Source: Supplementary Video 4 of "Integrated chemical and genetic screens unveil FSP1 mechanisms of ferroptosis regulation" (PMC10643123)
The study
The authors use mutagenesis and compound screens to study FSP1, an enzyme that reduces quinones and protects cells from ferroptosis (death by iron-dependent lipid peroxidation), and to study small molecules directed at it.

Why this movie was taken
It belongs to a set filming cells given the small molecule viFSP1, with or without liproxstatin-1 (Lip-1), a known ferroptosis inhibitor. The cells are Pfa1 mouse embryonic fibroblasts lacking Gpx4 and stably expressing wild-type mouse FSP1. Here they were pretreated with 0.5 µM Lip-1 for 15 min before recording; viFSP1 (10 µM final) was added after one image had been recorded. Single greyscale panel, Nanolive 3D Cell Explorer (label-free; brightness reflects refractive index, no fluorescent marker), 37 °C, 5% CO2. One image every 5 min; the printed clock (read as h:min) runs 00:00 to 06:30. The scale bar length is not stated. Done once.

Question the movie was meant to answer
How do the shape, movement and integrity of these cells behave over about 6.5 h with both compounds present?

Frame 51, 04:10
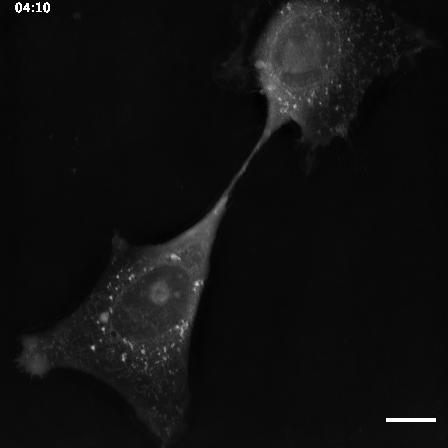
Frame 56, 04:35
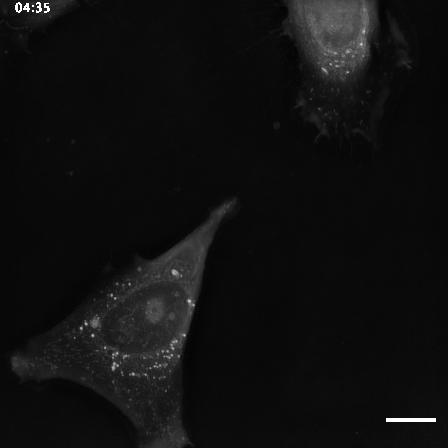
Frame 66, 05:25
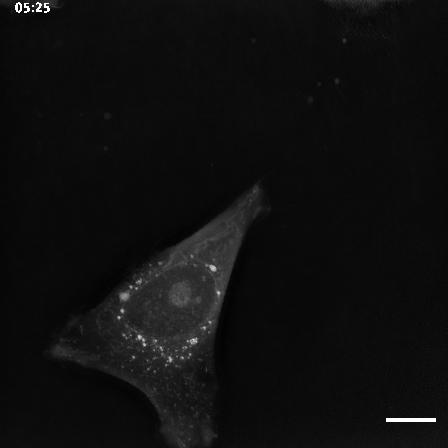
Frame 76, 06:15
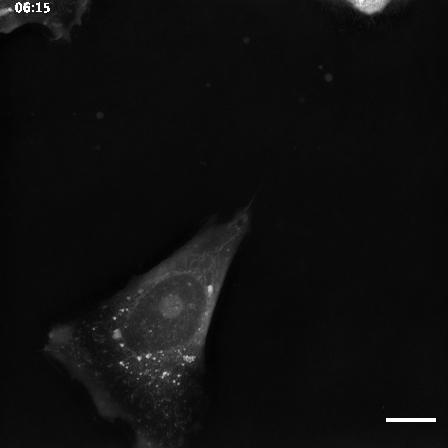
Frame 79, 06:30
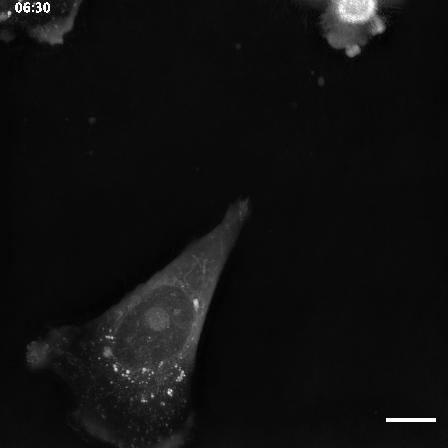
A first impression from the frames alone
Spread cell rounds up, stays as a dense cap for about an hour, then reappears as a small blebbing core with a pale skirt despite Lip-1. Seen: the cell is spread at 05:00, gathers in and grows more refractive at 05:10-05:20, and is only a stationary cap from 05:25. It reappears by 06:15-06:30 as a small, very refractive round core with a lobed skirt and knobs. Established: mitotic rounding and respreading can take about an hour, and daughters bleb as they respread; dying cells also round and bleb. Inference: the order (abrupt contraction, about an hour rounded, then a skirt and blebs) fits division with one daughter in view at least as well as death. If it is death, Lip-1 rescue was incomplete, or viFSP1 kills this cell by another route. This is the only event in the movie that bears on failed protection.

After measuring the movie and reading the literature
Edge cell's rounding: division or death, undecidable
One cell pulls in within minutes, leaves the top of the picture and shows again about 45 minutes later as a small, bright, blebbing edge; it could be dividing, dying or only rounding up briefly, and the view is too cut off to tell.

What this event is cannot be decided: the tests that would decide it (chromosomes, furrow, second daughter, membrane permeability, Lip-1-only control) are absent and cannot be run on this file. What is seen is one cell, in the only movie of this condition.

At 05:00 a spread fibroblast lies at the top edge. Over the next 20 min its rear pulls in, leaves small residues and the body brightens. It then leaves the picture. The first reader's dense stationary cap is at first only a blurred halo: no sharp body is in the field at frames 66-68, and bright slivers come and go at 69-73. A very bright edge returns at 06:05-06:10 and gains a skirt and knobs by 06:25-06:30, when the movie ends. The hour of rounding is inferred.

Cells in the sister films offer comparisons. In all 3 Lip-1 movies opened, cells divide. The 5 divisions I timed split about 20-30 min after rounding and respread from about 40-55 min. The present cell shows a two-lobed edge at 50 min, but a skirt only at 65 min, longer than 5 of 5. Two Lip-1 cells rounded and flattened again without visible division. The mouse-FSP1 cell followed without Lip-1 died differently, with hours of blebbing, slow contraction and swelling into a pale balloon, so ferroptosis is unlikely.

The strongest measurement against division is the core in the last frame: 39 px wide, median 205, against 63-76 px and 105-113 in uncut daughters (0 of 5 as small or bright). It is also smaller and brighter than the dying cells measured. The border cuts the core, and display scaling between films is unknown, so this is not proof of shrinkage. No nuclear fragmentation is seen. The nucleus was mostly out of view beforehand, so loss of nucleoli cannot be scored.

My judgement, not a measurement: division 40%, death of another kind despite Lip-1 32%, temporary rounding 17%, ferroptosis 5%, another cell or edge artefact 6%.

The passages of the paper that I read do not mention this cell. Fig. 4b does plot incomplete protection: mouse-FSP1 cells with Lip-1 fall to about two-thirds viability at 10 uM viFSP1 after 24 h, although LDH release stays near control. That is stronger evidence on failed protection than this one cell. Mitosis by refractive-index imaging is published (PMC6912651). The pixels are partly real; the meaning is open and the interest low.

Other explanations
1) Death despite Lip-1, not of the ferroptotic type seen here (~32%, cause untested). FOR: small very bright core with pale lobes and knobs; Fig. 4b shows about two-thirds viability for mouse-FSP1 Gpx4-KO cells with Lip-1 at 10 uM viFSP1, 24 h. AGAINST: no nuclear fragmentation or loss of integrity seen; LDH release with Lip-1 about 20%, little above DMSO; movie ends within minutes. No confirmed apoptotic cell was available as a reference.
2) Transient rounding without division (~17%). FOR: 2 examples in sister Lip-1 movies: a rat-FSP1 cell with nucleoli intact rounds at 60-63 and respreads by 65-68; a chicken-FSP1 cell rounds and blebs at 68-75 and flattens by 77-79. AGAINST: neither has so small and bright a core.
3) Ferroptosis breaking through (~5%). AGAINST: the mouse-FSP1 cell followed closely without Lip-1 blebs for hours, contracts slowly, stays about 93-105 px wide with bright nucleoli, then pales and balloons; no such prelude here.
4) A different cell, or an edge/halo artefact, accounts for the reappearance (~6%). FOR: no sharp body at 66-68, edge returns about 20 px to the right at 74, core brighter than every reference. AGAINST: a halo persists at the same place throughout.

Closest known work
Nearest opened: PMC10643123 (source). Same cells, drug and Lip-1; plots incomplete Lip-1 rescue at 24 h; does not describe this cell. PMC6912651 (opened, passages): label-free refractive-index tomography of mitotic cells from prophase to telophase; other cells, no drug. What would be left as new is only the shape of one clipped, unidentified event. Not opened, search opening only: PMC8413278 (holographic microscopy separating alive, apoptotic and necroptotic cells); PMC10338336 (another FSP1 inhibitor class).

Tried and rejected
Nucleolar loss before rounding as a prophase sign: nucleus largely out of field by 57-61, unreadable. Circle fits to the 66-74 cap: they fit a blurred halo (radius about 4 to 100 px depending on threshold), not used for size. Sizes of joined daughters and fragmented dead-cell masks dropped as unreliable; a 60-px rat daughter dropped because the border cuts it. 'Brightness jump proves mitosis' dropped because the median is biased as the cell leaves the field. Ferroptosis rejected as main reading. The first reader's 'fits division at least as well as death' is kept only weakly: timing and brightness jump lean to division, core size and brightness lean away.

